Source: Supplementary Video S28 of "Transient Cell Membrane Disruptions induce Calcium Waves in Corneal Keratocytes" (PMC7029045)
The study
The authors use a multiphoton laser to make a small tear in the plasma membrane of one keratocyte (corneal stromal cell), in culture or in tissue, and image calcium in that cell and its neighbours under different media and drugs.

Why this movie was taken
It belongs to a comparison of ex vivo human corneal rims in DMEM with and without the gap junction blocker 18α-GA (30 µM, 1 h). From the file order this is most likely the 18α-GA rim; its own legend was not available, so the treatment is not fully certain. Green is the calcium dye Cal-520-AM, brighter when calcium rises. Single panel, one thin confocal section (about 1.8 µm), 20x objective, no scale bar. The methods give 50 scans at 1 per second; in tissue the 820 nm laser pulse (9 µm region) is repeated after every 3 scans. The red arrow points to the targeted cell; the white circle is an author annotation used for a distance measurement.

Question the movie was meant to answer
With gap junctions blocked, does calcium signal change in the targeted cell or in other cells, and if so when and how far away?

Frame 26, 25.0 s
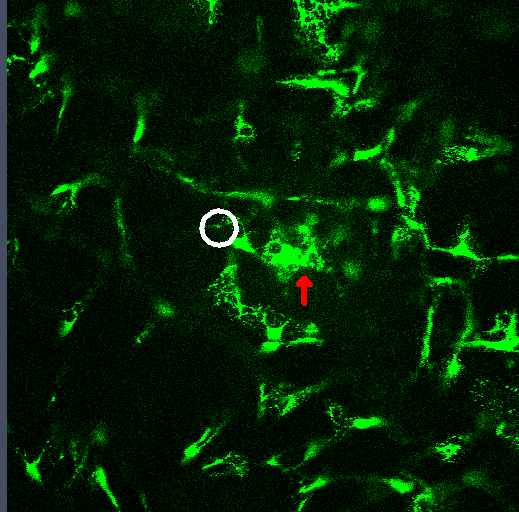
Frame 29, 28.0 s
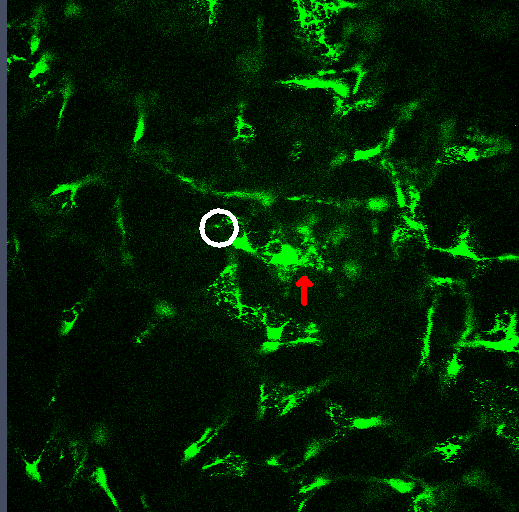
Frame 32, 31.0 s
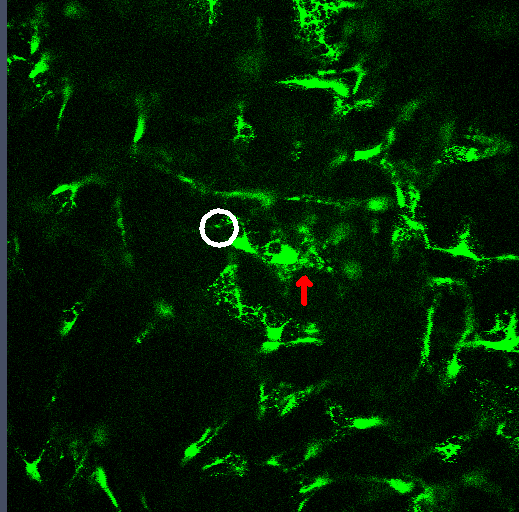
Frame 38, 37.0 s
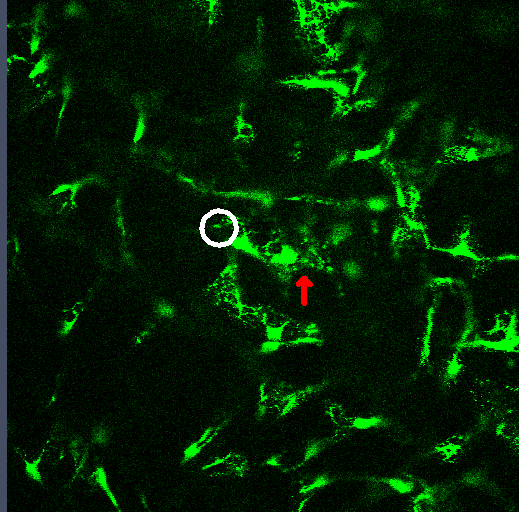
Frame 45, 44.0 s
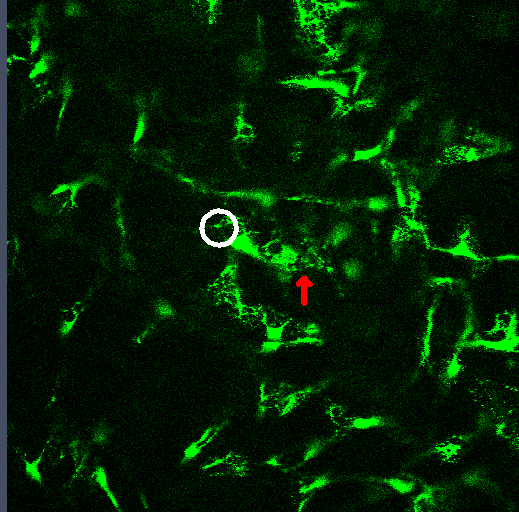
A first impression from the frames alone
The neighbour's rise never decays and could partly be dye gain rather than calcium. Seen: the neighbour brightens from its wound-facing strand toward its far processes over more than 20 s, without a peak or oscillation, while the target loses signal. The strand widens into a wedge that reaches the target's edge. Established: a purinergic calcium response usually rises in seconds and then declines or oscillates. Inference: slow entry, slow store release, repeated ATP doses or transfer of dye from target to neighbour could each give this filling. Since Cal-520 brightness combines dye amount and calcium, one channel cannot separate them. The two might even be connected parts of one cell or a bridged pair.

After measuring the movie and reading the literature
Cell beside the wound keeps slowly brightening
In one recording, a laser repeatedly hit one corneal cell and the cell touching it brightened from the contact outward and was still rising at the end, but the laser never stopped and the single dye cannot tell calcium from leaked dye.

What cannot be decided comes first. With one dye in one thin section, no test here separates calcium from dye or two cells from one. There is also no tissue movie with a single pulse.

What the first reader saw is real, in one neighbour in one movie. After the target breaks open at frame 20, the small cell touching it on the left rises from 49 to about 145 grey levels, against a baseline SD of about 1, and is brightest in the last frame. The contact end rises first, the circled processes about twenty frames later, and the strand widens into a wedge. The target ends below its starting brightness. Far cells are flat and drift is at most 0.1 pixel.

Is the missing decay unusual? Mostly not. All five other movies have areas still at 80% of peak or more when recording ends, including cultured cells with the same blocker and only one pulse (95 of 224 tiles) and calcium-free rim (9 of 16). Cultured neighbours in Fig 1b also remain mostly high at 50 s. Still climbing is rarer: 12 of 27 tiles here, against 4 of 224 after one pulse. The laser here fires after every third scan to the end, and near risers gain +3.27 across a pulse interval against +0.55 and +0.78 otherwise. Repeated injury is thus a reasonable reason, but not a sufficient one: two equally pulsed rims, S27 and S11, have no climbing tiles (0 of 47, 0 of 16).

The clock also needs care. In S27 and S11, far-tissue drift is several-fold larger across pulse intervals. Those intervals are probably longer than one second, or the pulse moves tissue. The staircase may therefore be unrecorded time, and "more than 20 s" is probably an underestimate.

Dye gain is a fair concern. A faint halo reaches farther stroma later and then fades, which fits dye leaving the target. But leaving is not entering: a reticular cell inside the halo barely changes. The target is bleached by the laser, 64-74% of wedge-body pixels are saturated, and two opposite-side structures also rise.

The paper shows the end state in Fig 9a and reports only distance for tissue; Figs 4 and 5 do the same for the other rims. Persistent calcium near an injured cell is known in astrocytes and slow contact-borne spread in cardiomyocytes. What remains new is small: slow wound-to-tip filling of one touching keratocyte in blocked human stroma, carrier unknown. A single pulse in tissue, a long recording and a calcium-insensitive second dye would decide it.

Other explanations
1. Dye transfer from target to neighbour (main cause about 0.15, some contribution about 0.35). For: delayed outward halo suggests material leaving the target; target falls below baseline; filling starts at the contact. Against: leaving the target is not entering a neighbour; the laser bleaches the target; gap junctions nominally blocked; the lower reticular cell inside the halo goes only from 92.7 to 94. Not testable with one channel.
2. Wedge is part of the target cell or a bridged pair (about 0.2). For: becomes continuous (junction 54 to 220). Against: opposite signal changes; dim gap of about 50 grey levels at baseline. No z-stack.
3. Staircase produced only by longer unrecorded time across each pulse (about 0.5 for the staircase, not for the rise). For: drift clock in S27 and S11. Against: S28 itself gives no significant result, and a pulse-driven tissue push could mimic it.
4. Focus or motion artefact (about 0.05). Against: drift at most 0.1 px, far cells flat.
5. Halo blur over the neighbour as cause of the late rise (about 0.05). It adds to the frame-20 jump, but the halo falls from 16 to 3.4 while the wedge climbs.

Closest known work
Nearest: PMC5640625 (opened), cited by the source paper. Astrocytes: persistent proximal calcium rise lasting beyond 120 s through gap junctions and lost without external calcium, and transient distal ATP response. Same: sustained signal near the injured cell. Differs: ratiometric dye, one stimulus; here gap junctions are nominally blocked, and Ca-free S11 still has 9 of 16 sustained tiles.
PMC7771078 (opened): laser killing of one cell; slow sustained contact-borne spread in cardiomyocytes, rapid transient in fibroblasts; the ablated cell dims.
PMC11023258 (opened): same group, corneal epithelium; waves often oscillate; 18α-GA has little effect.
PMC13738708 (opened, abstract only): distinct carbenoxolone-sensitive first-ring response in endothelium.
PMC7029045: source paper (opened).
Left as new: only the tissue time course in intact human stroma, with slow wound-to-tip filling of one touching cell under nominal gap junction block (1 cell).

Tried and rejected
Drift as cause: too small. Halo as cause of the late rise: opposite time course. Pulse-locked steps as proof that each pulse drives calcium: withdrawn after the drift clock; the step was also not significant in several regions (S28 70-130 px p=0.11, S27 near p=0.49, S14 near p=0.17, S11 near p=0.81). "S11 decays, so external calcium is needed": withdrawn, since 9 of 16 unselected tiles are sustained there, although several individual responders do decay. Late-selected masks for repetition: replaced by unselected tiles. Repeated pulses as a sufficient cause: rejected by S27 and S11. Diffusion coefficient from the halo (63-230 µm²/s): not used because of the uneven clock. S27 far risers: not counted; they begin before break-in. Mass balance: prevented by saturation and bleaching.

